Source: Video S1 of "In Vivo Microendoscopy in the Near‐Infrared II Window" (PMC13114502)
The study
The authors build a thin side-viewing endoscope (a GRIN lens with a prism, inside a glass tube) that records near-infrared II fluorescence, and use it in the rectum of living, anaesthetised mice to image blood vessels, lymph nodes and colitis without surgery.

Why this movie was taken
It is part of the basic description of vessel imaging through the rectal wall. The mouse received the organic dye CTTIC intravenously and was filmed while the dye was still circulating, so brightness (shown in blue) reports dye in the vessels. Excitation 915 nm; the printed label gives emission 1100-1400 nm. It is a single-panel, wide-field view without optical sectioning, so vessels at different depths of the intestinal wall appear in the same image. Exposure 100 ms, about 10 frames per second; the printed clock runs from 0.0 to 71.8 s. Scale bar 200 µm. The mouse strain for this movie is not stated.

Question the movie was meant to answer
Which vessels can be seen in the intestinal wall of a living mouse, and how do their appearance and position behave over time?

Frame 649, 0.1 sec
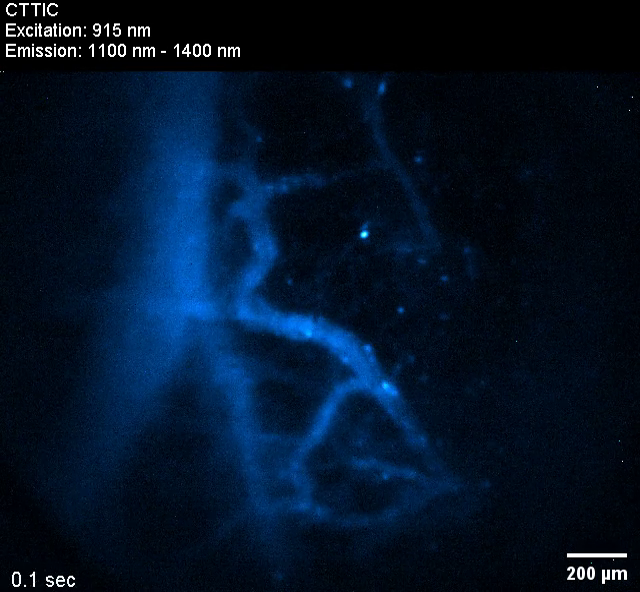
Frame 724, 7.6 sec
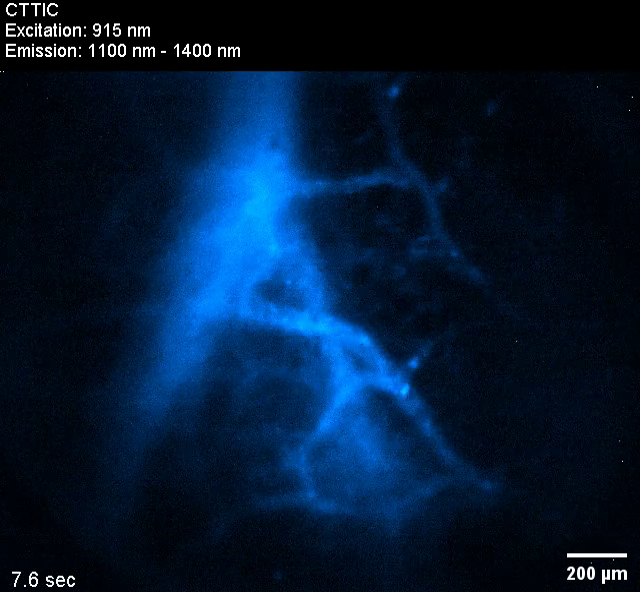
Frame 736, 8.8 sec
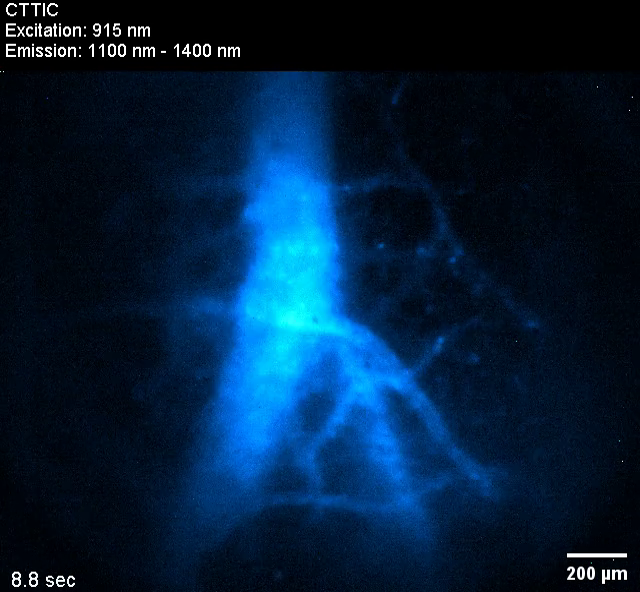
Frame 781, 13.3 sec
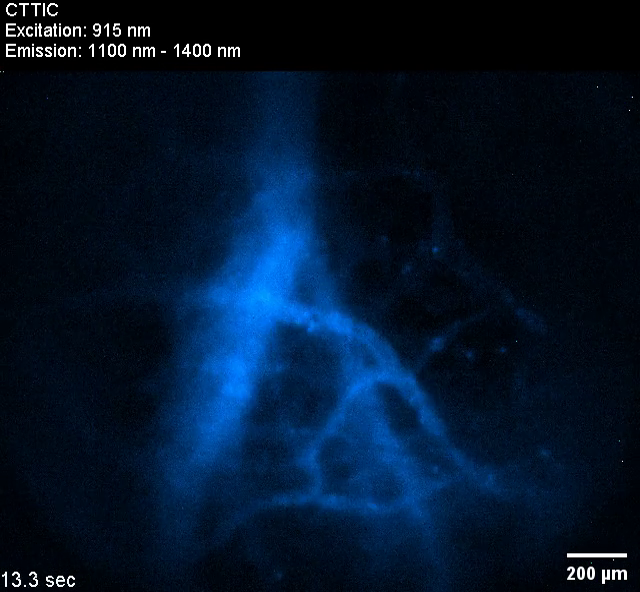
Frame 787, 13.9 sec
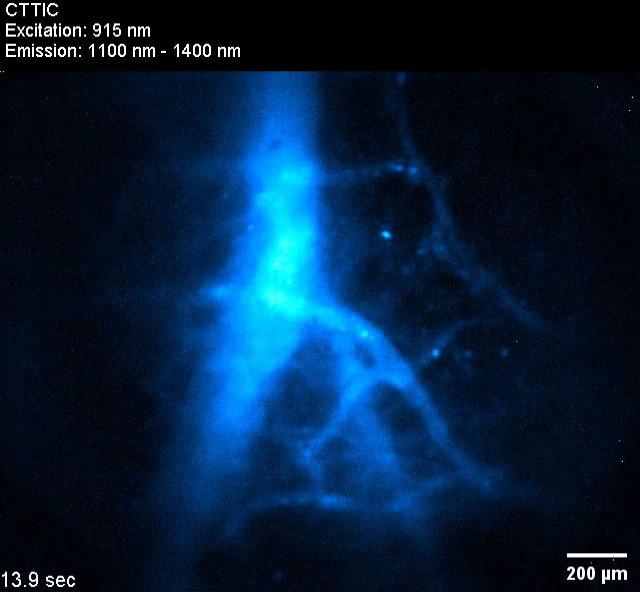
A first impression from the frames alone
The blurred large vessels may lie outside the rectal wall, sliding past a wall pinned by the probe. Seen: the broad vessels sweep by up to 300-400 µm while the sharp plexus usually moves less than about 70 µm relative to the probe. Fine plexus vessels can be followed on both sides of the broad vessel with no drainage into it. Established: NIR-II light scatters less in tissue, and perirectal and mesorectal vessels lie just outside the muscle. Inference: the rigid tube may hold mucosa and submucosa still while perirectal or pelvic vessels move behind them. The notes placed these vessels deeper in the wall or in an outer layer. If they are extramural, the endoscope sees through the whole wall, and the shear is rectum against surroundings rather than a property of the submucosa.

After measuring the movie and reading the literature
Large vessels slide behind the rectal wall network
In two of three recordings from inside a mouse rectum, a large blurred blood vessel once shifted by at least a third of a millimetre behind a sharp vessel network that moved far less, so it probably lies outside the gut wall; the source paper already says it records such motion, but does not say which vessels are outside.

A mouse rectum filmed from inside shows a sharp network of small vessels and, behind it, much broader blurred ones. The first reader proposed that the broad ones lie outside the wall and slide past a wall held by the probe. The tests that would settle this, depth measurement or histology, cannot be run on the movie.

The sliding itself is seen, in 2 of 3 recordings, one episode each. In the third recording the broad vessel lies about 370 µm further left before frame 703 than after 787, while the network differs by 51-61 µm. Nearly all of this is one event of about 2.4 s, in which the network also moves about 95 µm the same way. Afterwards both only jitter. In the first recording an oblique band moves about 465 µm against the network in 1.2 s, and about 640 µm by 3 s. Other measurements do not help: another band there shows no large sweep, and tracking failed in the second recording.

The network is not always held still: it shifts by about 220 µm between frames 133 and 145. That counts against strict pinning.

Two of two vessel stubs left of the broad vessel move with the network on its right (r=0.88, null 0.15). So the network crosses the broad vessel, with no drainage seen. A connection along the line of sight cannot be excluded.

The position is inferred. Figure S7 puts the whole wall at about 0.3-0.6 mm. A shift as large as that is hard to fit between two layers of one wall, and an apparent width near 300 µm, inflated by blur, fits a trunk outside. Large colon vessels enter from the mesentery and divide in the wall. For these two vessels I put an extramural position at about 70%. Breathing, gut motility and handling cannot be separated, and blur gave no reliable depth.

The source paper contains the core. It states that the videos capture movement of vessels 'within and outside the intestinal wall, driven by intestinal motility', citing this movie and Figure 2d,e. Its captions say only 'in the intestinal wall'. Figure 5c shows a similar broad vessel over a network in a healthy mouse. The two other movies show lymph nodes and cannot test it. What I add is the displacements, the tracked crossing and an inferred position for two vessels. The finding is largely the authors' own.

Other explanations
1. Both layers intramural (submucosal plexus over subserosal or outer-muscle vessels), sliding with contraction. For: captions say 'in the intestinal wall'; a few branches run under the serosa. Against: shear comparable to whole-wall thickness, and the vessel's width. About 22%.

2. Broad bands are mucosal folds or gut content. For: recording 1 bands are diffuse and mottled. Against: tubular, forking shape in recording 3, and still images of healthy mice with a broad vessel-like band over a plexus (Figure 5c, 22 mm). About 5% for recording 3, about 20% for recording 1.

3. Endoscope movement or focus change alone. Against: in the same frames two objects move by different amounts (about 370 against 55 µm). About 3%. An operator's push that moves tube and wall together against the body remains possible as the driver.

4. Driver: rectal motility (authors' statement), breathing or handling. Spectral peaks were 0.37 Hz (broad) and 0.15 Hz (plexus), but 3.3 frames/s aliases breathing. Cannot be told apart.

5. A junction between plexus and broad vessel that is out of view or along the line of sight. Not excluded.

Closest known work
Nearest: PMC13114502 (source; opened): same movie, same relative motion, said to be within and outside the wall. Left as new: the displacements, the tracked plexus crossing the broad vessel, an extramural assignment for two named vessels (inferred), and the untested idea of pinning.

PMC4398324 (opened in passages): photoacoustic endoscopy of rabbit oesophagus shows wall vessels and vessels extending into the mediastinum, with respiratory motion artefacts. Same idea of seeing beyond the wall from a lumen; different organ and method, and no layer-against-layer displacement in the passages read.

PMC10272736 (opened in passages): mouse colon vessels enter from the mesentery to the submucosa, few under the serosa. Fixed tissue, no motion.

PMC4735897 (opened in passages): visceral slide measured as shear in human abdominal MRI during breathing. Same mechanical idea, different site.

PMC6906443 (search result only): colon window that minimises motion.

PMC13335670 (opened, keyword passages only): NIR-II capsule endoscope; no matching result in them.

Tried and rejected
- Matching the recording 3 plexus to recording 1, to show one patch with the broad vessel displaced between recordings: scores 0.45-0.50, against 0.35-0.41 mirrored and 0.47 for an unrelated recording 2 frame. Alike by eye, but not proof; no cross-recording displacement is claimed.
- Recording 2: tracked limbs held in 18 of 56 frames with a weak match (0.55) for one; dropped.
- Right-hand band of recording 1: noisy, no large sweep, no coupling to the plexus; neutral.
- Depth from blur: fits vary from 29 to 49 µm with one degenerate, and scatter is not separable.
- Driver from frequency: limited by the 3.3 frames/s kept.
- A check returned nothing and was rerun in lighter form as a check.
- Other movies offer no second case.

